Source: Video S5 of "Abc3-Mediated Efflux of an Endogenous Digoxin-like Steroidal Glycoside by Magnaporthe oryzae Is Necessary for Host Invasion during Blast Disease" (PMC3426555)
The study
The authors study Abc3, a membrane transporter of the rice-blast fungus Magnaporthe oryzae, and look for the compound it exports. They use fission yeast (Schizosaccharomyces pombe) as a test cell, and compare the fungal compound with digoxin, a plant steroidal glycoside known to inhibit the Na+/K+ ATPase of heart muscle cells.

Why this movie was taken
It is one of a set of S. pombe F-actin movies covering different treatments and a mutant, with a residual-solvent control. This one shows wild-type cells given digoxin; the methods state a 6 h treatment, but not the dose used for imaging. F-actin is labelled with GFP, by either GFP-CHD (the calponin homology domain of Rng2) or Lifeact-GFP; which one is used here is not stated. Single grey-scale panel, GFP signal bright on dark. Spinning disk confocal; z-stacks covering 4.5 µm in 0.5 µm steps, probably shown as maximum projections. The methods give one stack every 2 min over 2 h, which fits the 60 frames. No clock or scale bar is visible in the frames supplied.

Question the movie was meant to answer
How is F-actin arranged, and how does it change over time, in wild-type fission yeast treated with digoxin?

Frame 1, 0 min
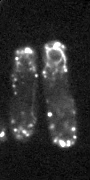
Fission yeast are rod-shaped cells that grow at their tips and divide across the middle, and F-actin serves both jobs. In other work, Arp2/3-built patches drive endocytosis at growing tips and turn over within tens of seconds, formin-built cables carry myosin V cargo along the cell, and a ring of actin and myosin II assembles at mid-cell for cytokinesis. The GFP probe binds filaments, so it reports all three. The movie asks whether digoxin, known for blocking the animal Na+/K+ ATPase, disturbs this organisation, and any route to actin in yeast would have to be explained.

After about 6 h in the drug, both cells still direct patches to both ends, and neither has a medial ring, which fits bipolar interphase growth. The left cell keeps one faint cable along its side, and some of its patches stray down the flanks. Each cell also carries an oversized actin mass at one tip, probably clustered or merged patches. The right cell is stranger: thick bundles leave that mass and curve around a round, probe-poor body, perhaps a vacuole or another swollen compartment. Curved bundles and closed loops also appear in the study's solvent-control movie, so looping by itself cannot be assigned to digoxin.

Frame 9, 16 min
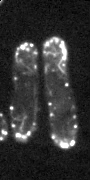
Both cells keep rebuilding actin without losing polarity. Patches stay concentrated at both tips and neither cell assembles a medial ring, while the large tip masses break up and re-form within minutes. They are therefore dynamic patch clusters rather than inert aggregates.

The cables are the more unusual part. The left cell, which had one faint cable, shows a thick forked bundle from its upper tip at 2 min, then a long bundle down one flank at 8 and 10 min that has faded by 16 min. Formins at the tip probably nucleate these filaments and crosslinkers bundle them, with disassembly soon following. Thick bundles are thus not peculiar to the right cell, as I first suggested.

The right cell's cage is lost by 2 min, curves around a round space again from 6 to 14 min, then gives way to cross-strands and a kinked bundle. Actin may be repeatedly re-forming around a persistent compartment, but the compartment itself is unlabelled. Filament turnover clearly survives digoxin; whether its rate is normal needs the solvent control.

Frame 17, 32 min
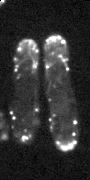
Both cells keep growing while rebuilding their tip actin. Each lengthens by about 4 to 5%, with both ends advancing. Digoxin therefore has not stopped tip growth, and neither cell assembles a ring.

The right cell's upper tip restructures fastest. Actin closes into a small loop at 18 min, forms an arch over a fringed cross-bundle at 22 min, breaks into patches and clumps by 24 min, and sweeps around a larger round space at 26 min. By 32 min the tip holds mainly patches, with shorter bundles behind. This weakens my persistent-compartment idea: the enclosed space changes size and position, so long bundles probably bend and loop within the confined tip, perhaps under myosin pull.

The left cell makes subtler versions: a flank bundle at its lower end at 26 min, gone by 30, and arched strands behind its upper tip at 32 min. Bundling thus affects both cells. The study's solvent-control cells also form thick curved bundles, so bundling in itself need not be a drug effect.

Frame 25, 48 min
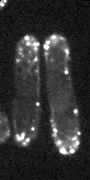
Tip actin in the right cell shifts from curled bundles toward long axial cables, then thins to mostly patches. A cable already lines one flank near mid-cell at 36 min. At the upper end a looped network at 38 min becomes a dome with a thick side bundle at 40. By 42 min strands converge behind the tip and a cable runs down the flank past mid-cell; at 46 a thin, straight strand also descends from the tip. By 48 min the cage is gone, supporting transient looping over a persistent compartment. Filaments can therefore still extend into cables, probably with formin nucleation and crosslinking setting the balance.

The left cell draws bundles into a V behind its upper tip at 36 min, loops one at 38 and breaks it into short strands at 40. Its lower patch cluster thins at 42 min, partly recovers at 44, thins again at 46 and is rebuilt by 48, so patch supply to that tip fluctuates without lasting loss of polarity. In other work, tip Cdc42 oscillates over several minutes (PMC7464287), a possible cause.

Growth continues: the left cell lengthens by 4 to 5% and the right by 2 to 3%, and neither builds a ring.

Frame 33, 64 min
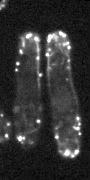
Cables lengthen again while patches keep reorganising at the tips. At 52 min the left cell runs bundles down both flanks behind its upper tip and joins them with a bowed crossbar, which shrinks to a short remnant by 56. At 58 min a forked strand spans the cytoplasm in the same region. It is gone by 60, when a strand lies along one flank; this is faint at 62, and by 64 a thick bundle reaches mid-cell. Formin assembly from the tip plus crosslinking would explain this. The right cell forms a thick flank bundle at 54 min, has largely lost it by 56, when a cable lines its lower flank instead, and concentrates actin into a diffuse tip cap with trailing strands at 62; patches and long flank cables occupy that end by 64.

The left cell's lower patch cluster disperses at 50 min, recovers by 54 to 56, nearly vanishes at 58 and is back as a row of patches by 60, before weakening again. Its upper tip stays well supplied throughout. Competition between tips for polarity factors or actin is possible.

Both cells lengthen by 4 to 5% and still build no ring. They are now a little over four widths long. Wild type enters mitosis at about 14 µm (PMC3956294), and the study's solvent-control cells build rings at only about three widths. Digoxin may therefore delay mitotic entry, although so few cells cannot establish it.

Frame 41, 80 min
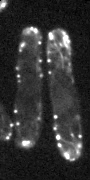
The left cell makes its most extensive cables so far. At 66 min they run along both flanks and cross behind the lower tip, which has almost no bright patches, while the upper tip keeps its own. By 68 min the lower cluster is back although a long flank cable remains. By 72 min cables are sparse and patches line both ends; a flank cable returns at 74 and is still there at 76 beside patches at both tips. Patches and cables draw on the same actin in the cell, so a limited pool could contribute to the dip at 66, but cables and bright patches coexist too often here for a simple exchange. Because one tip dips while the other holds steady, patch supply seems to be set partly at each tip, and competition between tips remains possible.

The right cell's upper tip goes from one thick bundle at 66 min, through changing arches and crossbars, to a loose set of axial strands at 80. Bundles also form at its other end: one descends toward the lower tip at 68 min and a curved one spans that tip at 80, so bundling is not confined to one end.

Both cells lengthen by about 4% without a ring, so growth continues while division remains absent.

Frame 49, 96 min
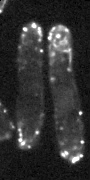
The cells keep swapping tip bundles for patches within a few minutes. The left cell's upper tip sends a thick bundle down one flank at 86 min, replaces it with a patch-rich cap by 88, makes a cable down the opposite flank by 94, and holds almost only patches at 96. Its lower tip grows an axial strand at 90 that is also gone by 94. Formins are probably firing in short bursts, with severing or disassembly soon clearing each bundle.

The right cell weakens my idea of one whole-cell monomer pool: at 88 to 90 and again at 96 its upper tip is full of bundles while its lower tip is mostly patches. The formin-Arp2/3 balance may instead be set locally. Its upper bundles change from an arch to diagonals, then crossbars, and at 96 a looped mesh joins a cross-strand that bends sharply into a flank cable.

Both cells lengthen by about 4 to 5%, still without a ring. The right cell's single mid-cell haze may be probe in one undivided nucleus, which would fit prolonged interphase.

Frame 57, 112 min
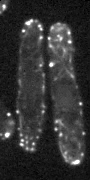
Both cells keep turning over actin, but their cables and patches now reach further from the tips. The left cell throws a diagonal bundle across its upper end at 98 min, breaks it into flank strands by 102, and converges cables on its lower tip at 104. Its upper tip has few bright patches at 110; by 112 patches are back at both ends and also dot both flanks past mid-cell. In both cells the middle half holds about 43 to 45% of the actin signal at 112 min, against a usual 37 to 38%, more than before. That suggests a loosening of polarised actin, though a single time point cannot show whether it lasts.

The right cell swaps a looped bundle with a crossbar (98) for axial strands (102), then a thick flank bundle (106). At 110 a dotted band crosses it well above the mid-cell haze; crossed strands near there at 112 argue for transient cables over a nucleus-positioned division ring. A branched bundle near its lower tip at 110 gives way to curved cables, confirming that both ends bundle.

Both cells lengthen by about 2 to 3%, still without dividing.

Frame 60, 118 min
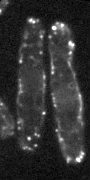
Both cells move actin out of their tips and along their sides. The middle half of each cell, which usually holds 37 to 38% of the actin signal, holds about half of it by 118 min. Fading of the probe dims all structures but would not by itself move signal toward mid-cell, so this looks like a real loss of tip focus.

The right cell gets there by clearing the bundles from its upper tip. Its mesh becomes an arch, crossbar and descending strand at 114 min, while a long cable already lines its lower flank; by 116 one bundle curves onto the near flank while another joins the far flank and runs past mid-cell. By 118 beaded cables line both flanks, and the tips hold mainly patches. Myosin pull or crosslinking may align looped filaments, though new assembly alongside loss of the old is equally possible.

The left cell forms a bundle across its upper third at 114 min and loses it by 116. Its flank patches persist while its tip clusters weaken, so the loosened polarity lasts at least these 6 min and deepens.

Neither cell clearly lengthens or builds a ring. Over two hours in digoxin, actin turnover continued without division, and tip growth continued until this last interval. In the study's solvent control both cells built rings and separated during the movie, so the missing division is a candidate drug effect; bundling is less so, because the control cells bundle too.

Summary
Fission yeast use Arp2/3-built patches for endocytosis at growing tips, formin-built cables for transport, and a medial ring for division. After about 6 h in digoxin, both main cells still direct patches to both ends. The right cell also bends thick bundles around a round space at its upper tip (0 min).

Over two hours both cells rebuild this actin continually. Their large tip masses disperse within minutes (by 16 min), and bundles form and vanish between 2 min samples as arches, loops and crossbars, most strongly at the right cell's upper tip (18 to 46 and 96 min). Both cells extend cables along their flanks at times (64 to 68 min), often beside bright tip patches. From 112 min both cells lose tip focus: flank patches and long flank cables spread until the middle half of each cell, which usually holds 37 to 38% of the actin signal, holds about half of it at 118 min.

From 0 to 118 min the left cell lengthens by about a third and the right by about a quarter, yet neither builds a ring.

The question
The movie answers this partly. It shows that digoxin-treated cells retain patches and cables, keep their actin polarised for most of two hours, and keep it dynamic (0, 32 and 64 min). It also shows coarse, looping bundles at the tips (0 and 96 min), and actin spread along the flanks late on (112 to 118 min). Actin is neither lost nor frozen.

The solvent-control movie helps to sort these features. Its cells also carry tip masses, thick curved bundles and occasional loops, so bundling alone is not specific to digoxin, though in the digoxin cells loops gather mainly at the tips. Both control cells build medial rings and separate during the movie, which the digoxin cells do not. With two cells in each movie, at different cell-cycle stages, this remains suggestive, and ordinary variation or repeated illumination cannot be excluded, especially for the late spread. Patches turn over faster than the 2 min sampling, so their lifetimes cannot be judged, and the start of the drug response came before the movie.

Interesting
1. The cells go from about three and a half to four widths long to about four and a half to five without a ring, whereas the solvent-control cells build rings at about three widths. Digoxin may delay mitotic entry, for instance through Wee1/Cdc25 or stress signalling. Growth without division is clear here; the delay is uncertain. Measure septation length and follow nuclear and spindle-pole markers, with and without drug.

2. Tip bundles form closed loops that change size and position. Long filaments may buckle in the confined tip under myosin pull, or be guided by an unlabelled vacuole. Looping is clear, its cause is not, and similar tip loops appear in the study's movies of ATS-treated and *tef2*Δ cells. Add membrane dyes, image every few seconds, and test *for3* and *myo52* mutants with both actin probes.

3. The left cell extends mainly at its upper end, by about three times as much as at its lower end, while the right cell extends about equally at both. Shared stage drift cannot explain both patterns, though the left cell sliding on its own could. Its lower patch cluster repeatedly weakens (50, 58 and 66 min). Unequal competition for Cdc42 could explain this, but bright patch signal at the two ends rises and falls independently in the left cell and is only weakly opposed in the right. Confidence is low. Track tip growth against birth scars alongside a Cdc42-GTP reporter.

